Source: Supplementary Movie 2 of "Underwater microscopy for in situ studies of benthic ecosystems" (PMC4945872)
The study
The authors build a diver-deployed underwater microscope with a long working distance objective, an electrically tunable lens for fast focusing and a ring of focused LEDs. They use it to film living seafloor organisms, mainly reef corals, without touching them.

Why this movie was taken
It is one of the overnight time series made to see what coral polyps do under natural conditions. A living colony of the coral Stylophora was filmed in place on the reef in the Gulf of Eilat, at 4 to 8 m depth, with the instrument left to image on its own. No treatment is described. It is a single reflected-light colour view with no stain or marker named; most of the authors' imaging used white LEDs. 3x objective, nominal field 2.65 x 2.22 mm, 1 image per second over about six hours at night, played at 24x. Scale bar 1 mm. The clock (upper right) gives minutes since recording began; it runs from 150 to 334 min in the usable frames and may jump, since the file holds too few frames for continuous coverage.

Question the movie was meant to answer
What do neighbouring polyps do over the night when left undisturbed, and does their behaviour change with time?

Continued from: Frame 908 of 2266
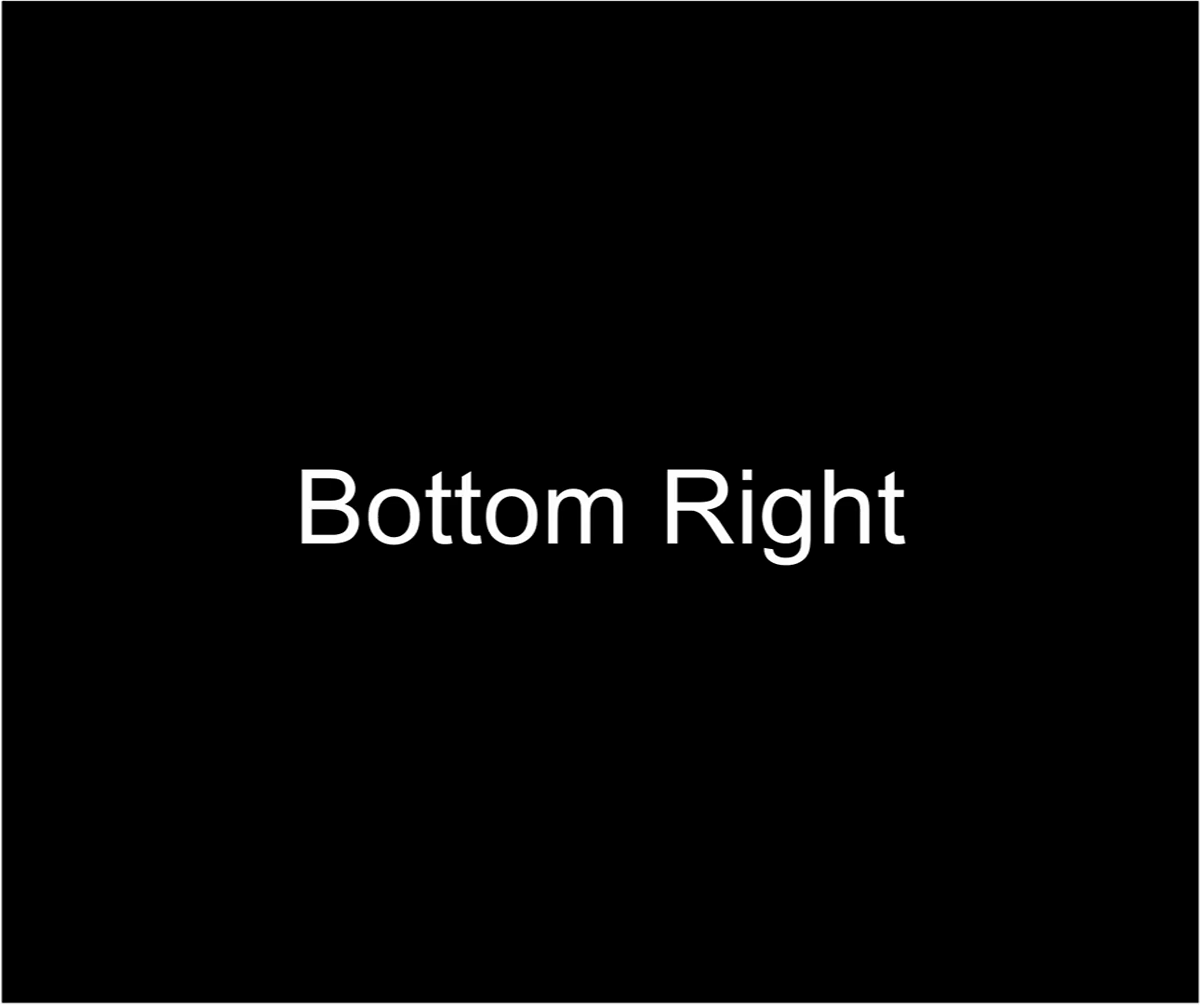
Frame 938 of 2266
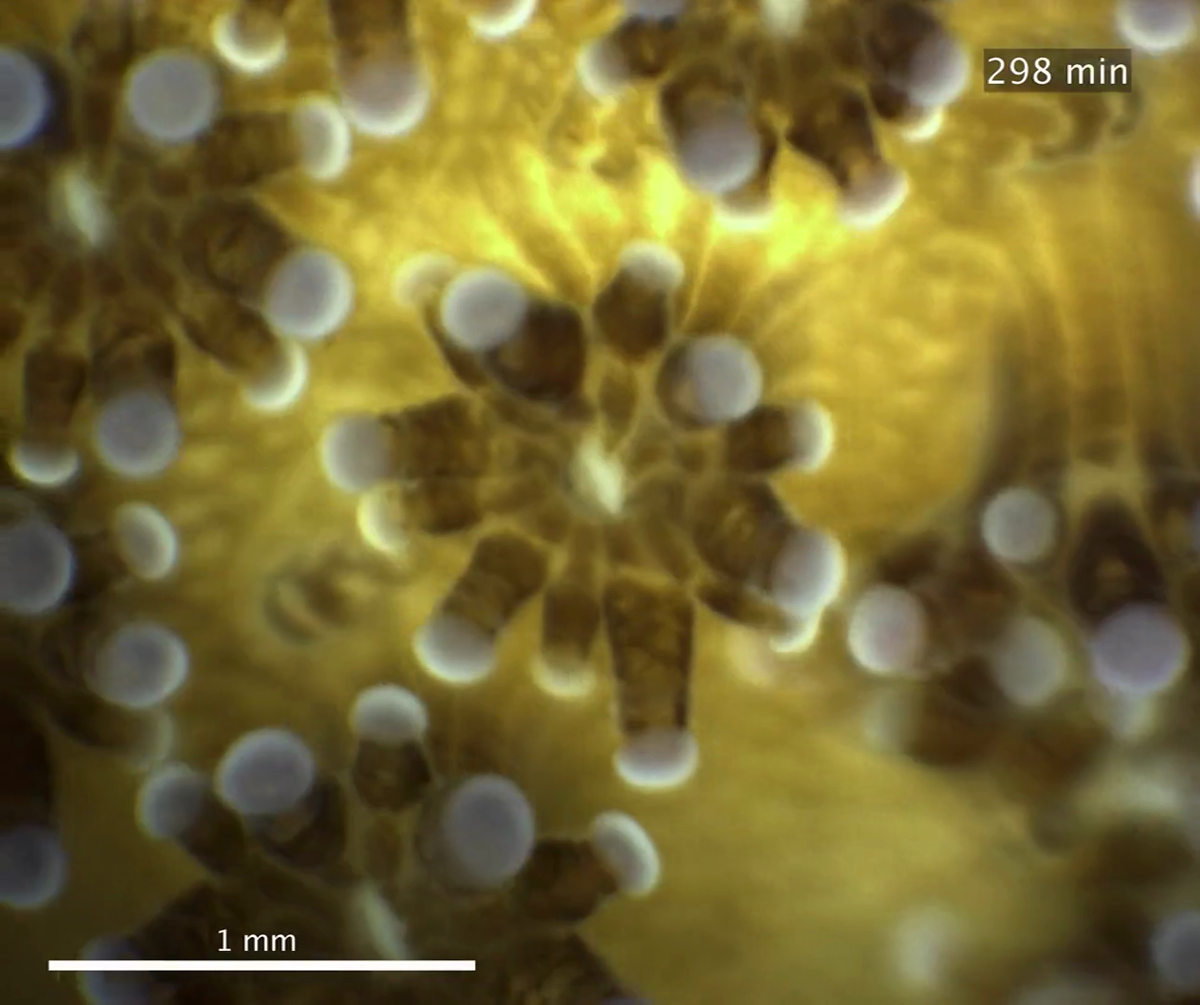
The colony is still expanded more than two hours later, and bending between neighbours has appeared again, now toward the lower right. The clock jumps from 162 to 298 min, so the central and right-hand polyps' earlier link came apart unseen. The central polyp is again an open rosette of about twelve tentacles, alternately raised and lowered around a pale, slit-like mouth.

The right-hand polyp is now strongly bowed away from the upper polyp. Its long column lies exposed with lengthwise lines, probably mesentery attachments, and its mouth is out of view. Its acrospheres crowd toward a blurred group of tentacles below, though defocus prevents proof of contact.

The central polyp shows similar ridges on its upper flank, so it probably tilts slightly the same way. A weak current could contribute, but the left-hand polyps remain open, which favours local one-sided contraction. Clustering therefore seems to recur at other sites and times, with no food visible to explain it.

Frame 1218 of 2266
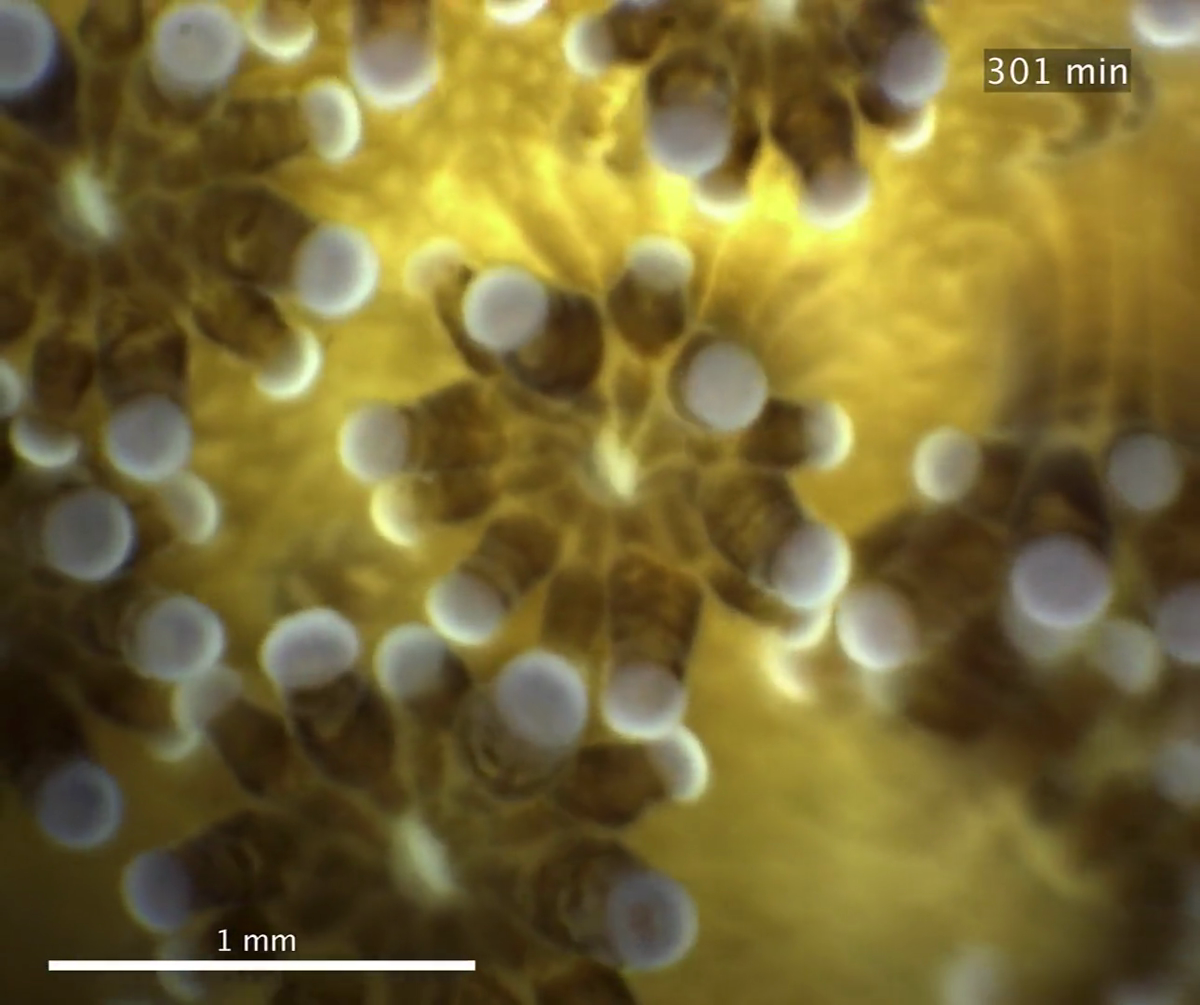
The lower polyp now carries out its own bend and return while the central polyp stays open. Between 298 and 299 min it tilts away from the centre until its mouth is out of view and its column lies exposed, with faint lengthwise lines. It then swings back from about 300 min, and by 301 min it is an open rosette with a slit-like mouth, its upper acrospheres meeting or overlapping the central polyp's lower tentacles.

Its column probably stays inflated while one-sided contraction relaxes. Surge rocks most crowns together, but the lower polyp's dip is deeper and held for most of a minute, which favours its own muscles. The right-hand polyp stays bowed throughout, so bends can last minutes in one polyp while another reverses. An upper tentacle of the central polyp folds almost over its mouth at 299 min and again near 300 min, each time as the crown tips with a shared sway, so this could be passive rather than feeding.

Small visitors reach the right-hand polyp. A dark body with a bright glint sits beside one of its acrospheres for at least 16 s in minute 298, and a glinting, speckled body passes another tentacle in minute 299. They are probably tiny animals, though a gas bubble would also glint. Neither is seen swallowed, but food may be present at this bout.

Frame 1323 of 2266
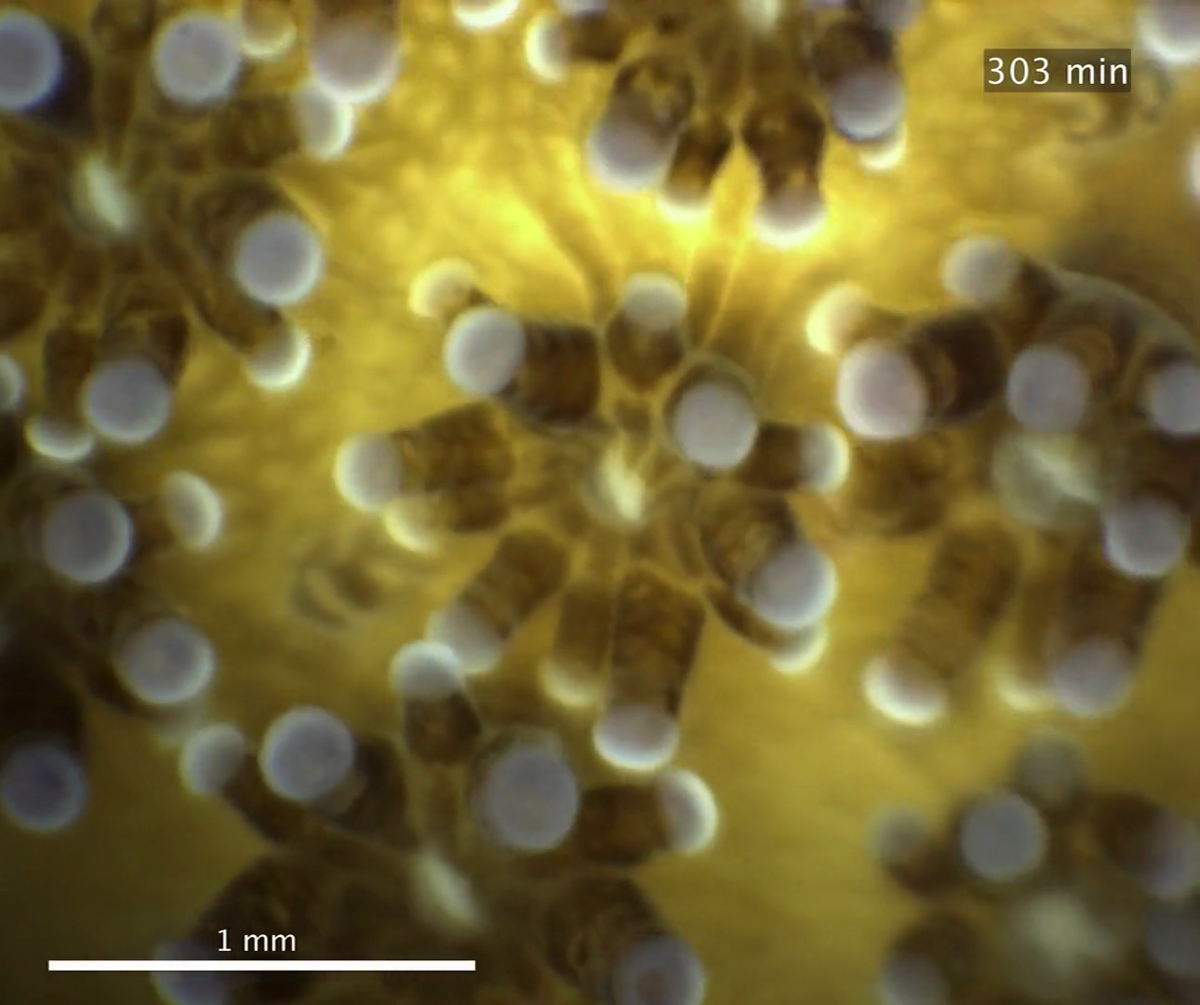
The right-hand polyp now ends its bend and parts from a lower-right partner. At 302 min a hazy pale area lies between their crowded tentacles. Over the next 20 s or so the two tentacle groups separate, and in about as long again the right-hand mouth turns to the lens. The blurred tentacles noted at 298 min therefore most likely belonged to this second polyp, which also opens as they part. After a bend held for minutes, such a quick recovery fits relaxing longitudinal muscle while gut pressure straightens the column.

Both polyps now show broad, pale mouth regions, and the right-hand one looks swollen around its slit, unlike the central polyp's narrow mouth. The central polyp looked similar after separating at 161 min. Mouth-to-mouth contact, perhaps with exchange of mucus or food, thus becomes more plausible, though no transfer is visible.

The lower polyp draws most tips away from the central polyp, which stays open: overlapping tentacles alone need not trigger a bend.

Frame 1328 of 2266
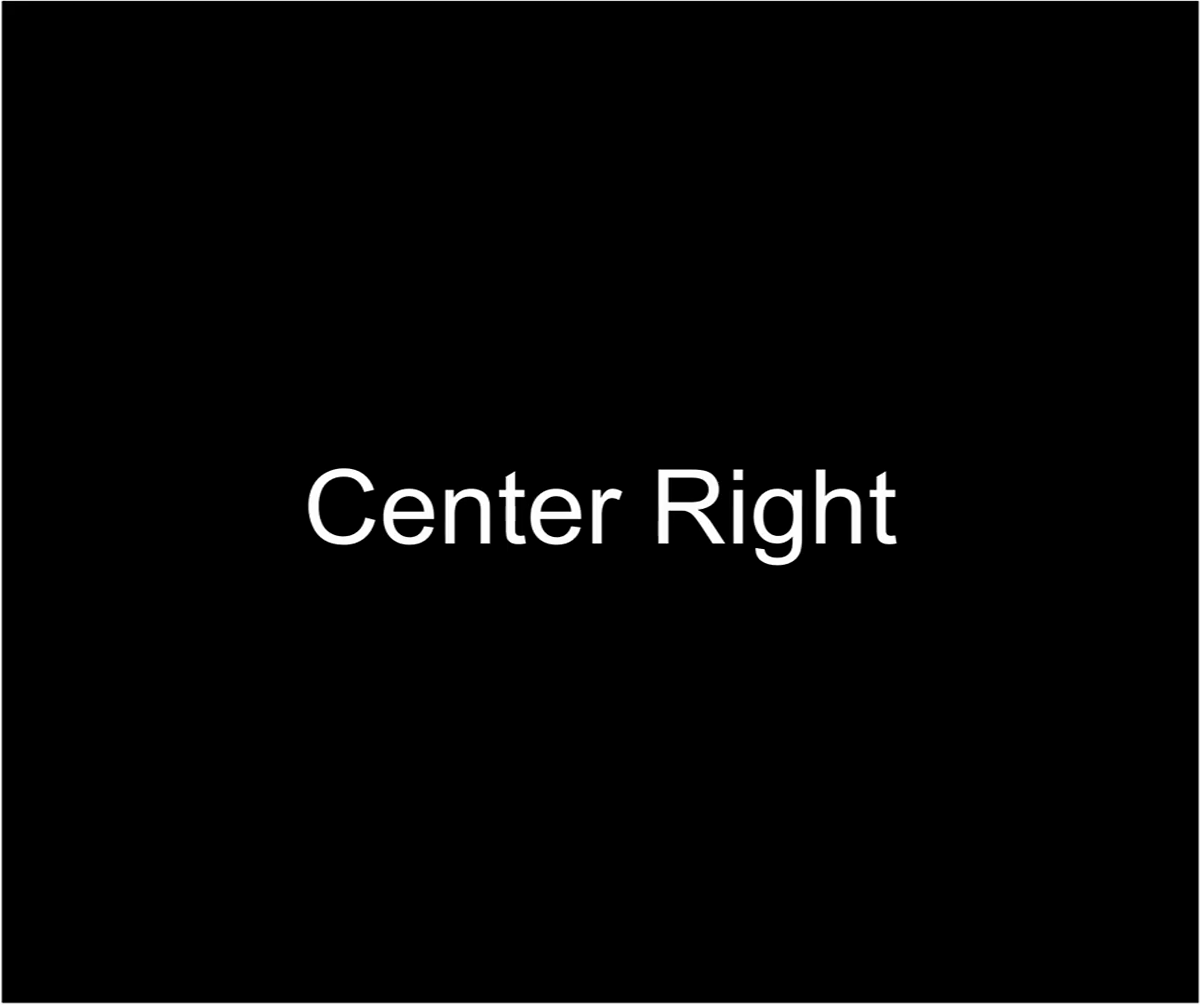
The colony cannot be followed here, because a second title card, "Center Right", replaces the living view; the polyps have not withdrawn. When last seen at 303 min, the central, right-hand, lower and lower-right polyps were all expanded with their mouth regions facing the lens. The right-hand polyp still had the broad, pale mouth region it showed on parting from its lower-right partner, so whether that swelling subsides is left unseen.

The earlier card, "Bottom Right", preceded the bout between those two polyps, so each card probably names the site of a chosen interaction. This one would then point to the central and right-hand polyps, whose nearest acrospheres almost met at 303 min while both columns stood upright. They leaned together at 162 min, so a second bout would suggest that partners meet repeatedly. Because the clips appear selected, they show that bending recurs, but not how often, nor whether it becomes commoner as the night goes on.

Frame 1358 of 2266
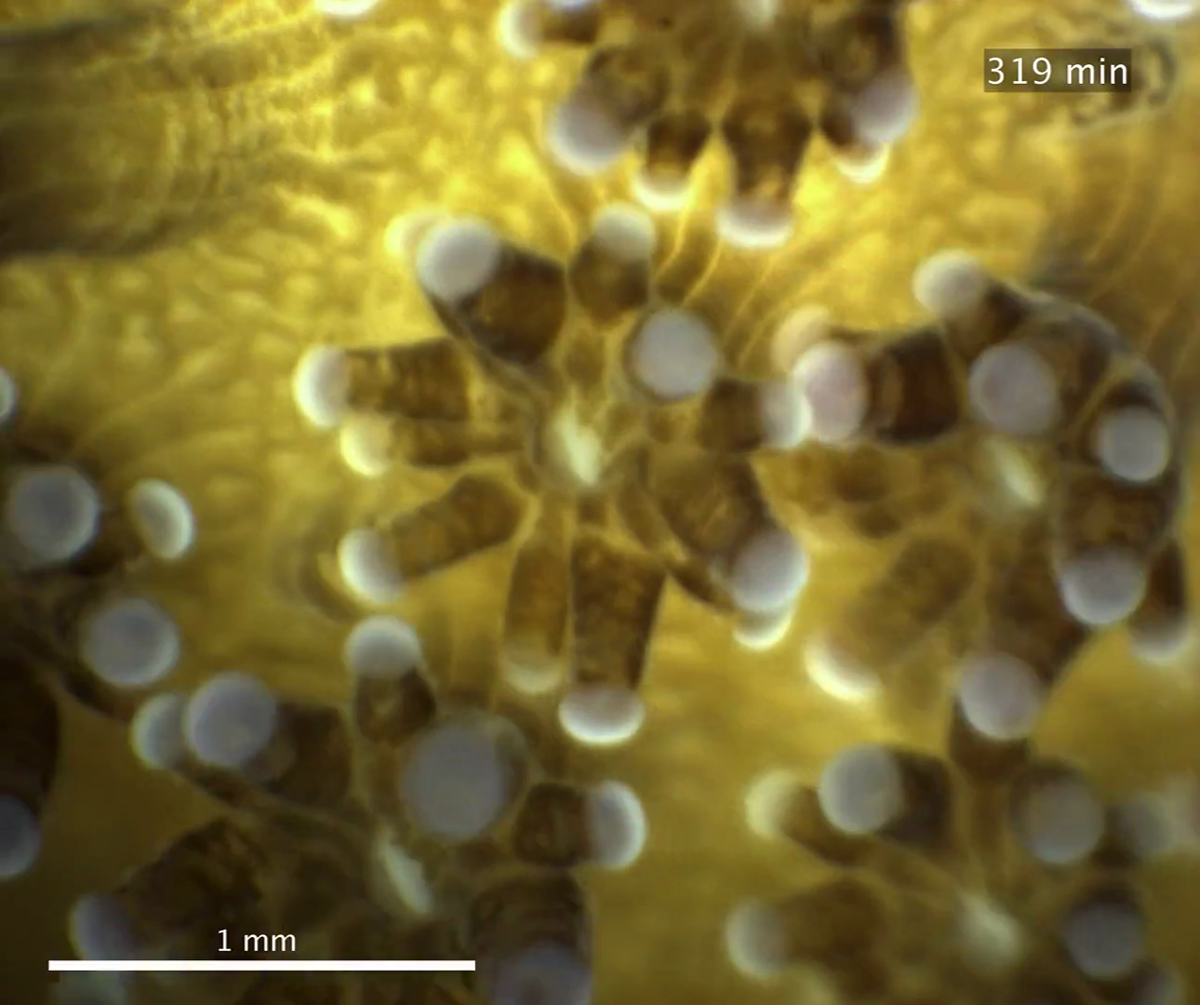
The colony is still expanded at 319 min, and the central and right-hand polyps are both open, with tentacle tips meeting or overlapping between them. The clock has jumped about 16 min, so how they reached this posture is unseen. A similar tip-to-tip meeting came just before the central polyp's swing at 161 min. Here neither column is strongly bowed and both mouths face the lens, so this could be the start of a bout, its end, or mere overlap.

The right-hand polyp's mouth has narrowed from the broad, pale region of 303 min to a slit, so that swelling was temporary, as expected if it accompanied the earlier contact.

The upper-left polyp, an open rosette at 303 min, now has its crown out of view, and a brown flank with fine parallel lines lies where it stood. It has probably bowed away over the edge, so one bend is already under way. Lengthwise lines on the central polyp's upper-right flank, probably mesentery attachments, suggest only a slight tilt. The lower and lower-right polyps stay open, and no prey is evident.

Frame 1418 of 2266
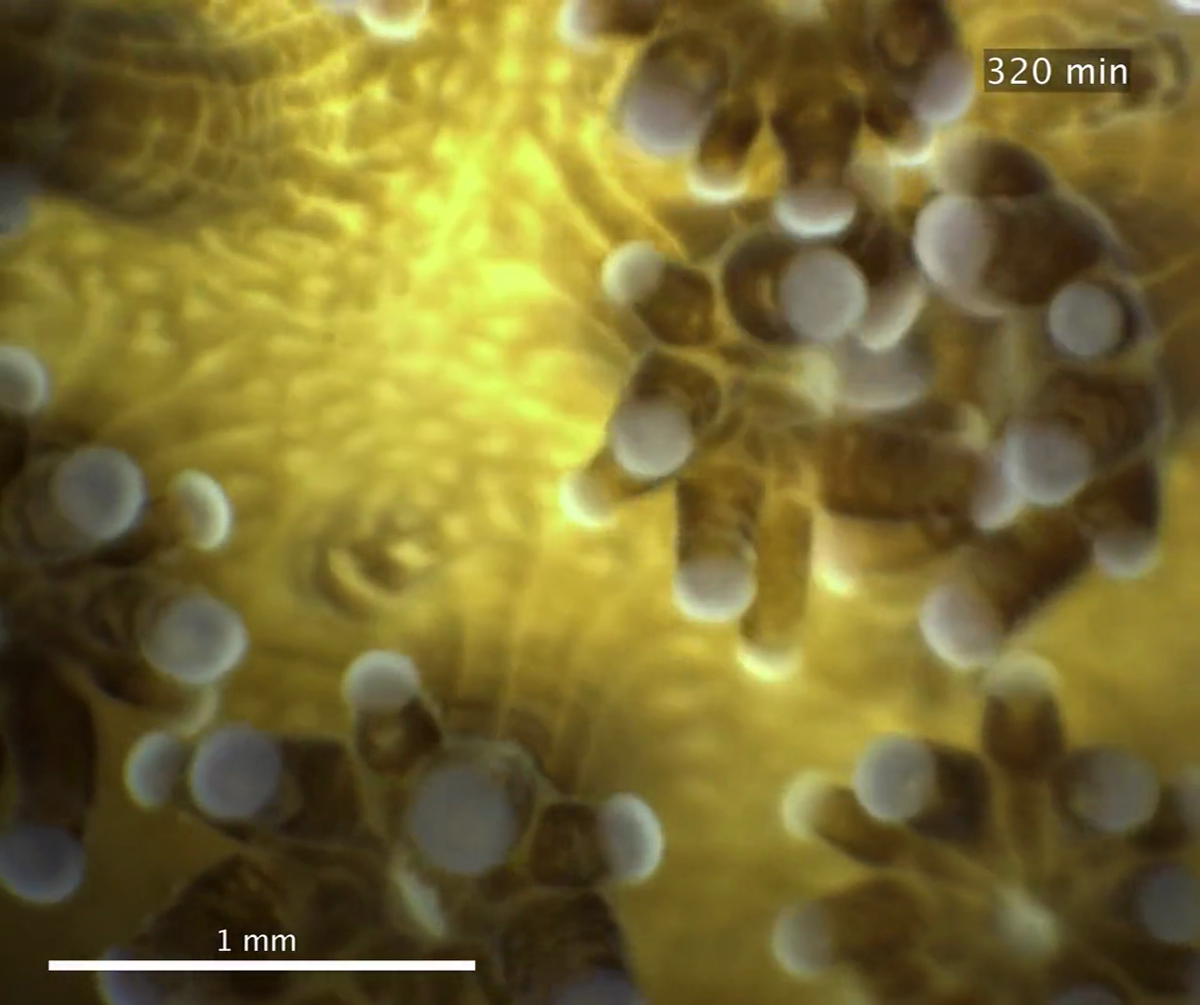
The central polyp now begins a second bout with the right-hand polyp, as the "Center Right" card suggested, so partners can meet again after hours. For most of the interval both stay upright while gentle sway brings their nearest tips together and apart. Then, within about 6 s, the central polyp swings well beyond that shared motion, its far-side tentacles gathering behind it and baring the coenosarc it had covered. The right-hand polyp leans inward more modestly, its mouth turning out of view.

Such a fast swing without deflation fits one-sided muscle contraction. The lower-right polyp stays open and the lower one tilts only slightly, while the upper-left polyp was already bowed out of view before the swing began, so the timing is not shared as a current would make it. The nearest tips looked slightly apart some seconds beforehand, which weakens immediate touch as the trigger; delayed response, brief unseen contact or a chemical cue remains possible.

The central polyp's pale mouth region now faces its partner, beside a blurred acrosphere of uncertain ownership. That would suit mouth-level exchange, but neither mouth contact nor transfer is visible.

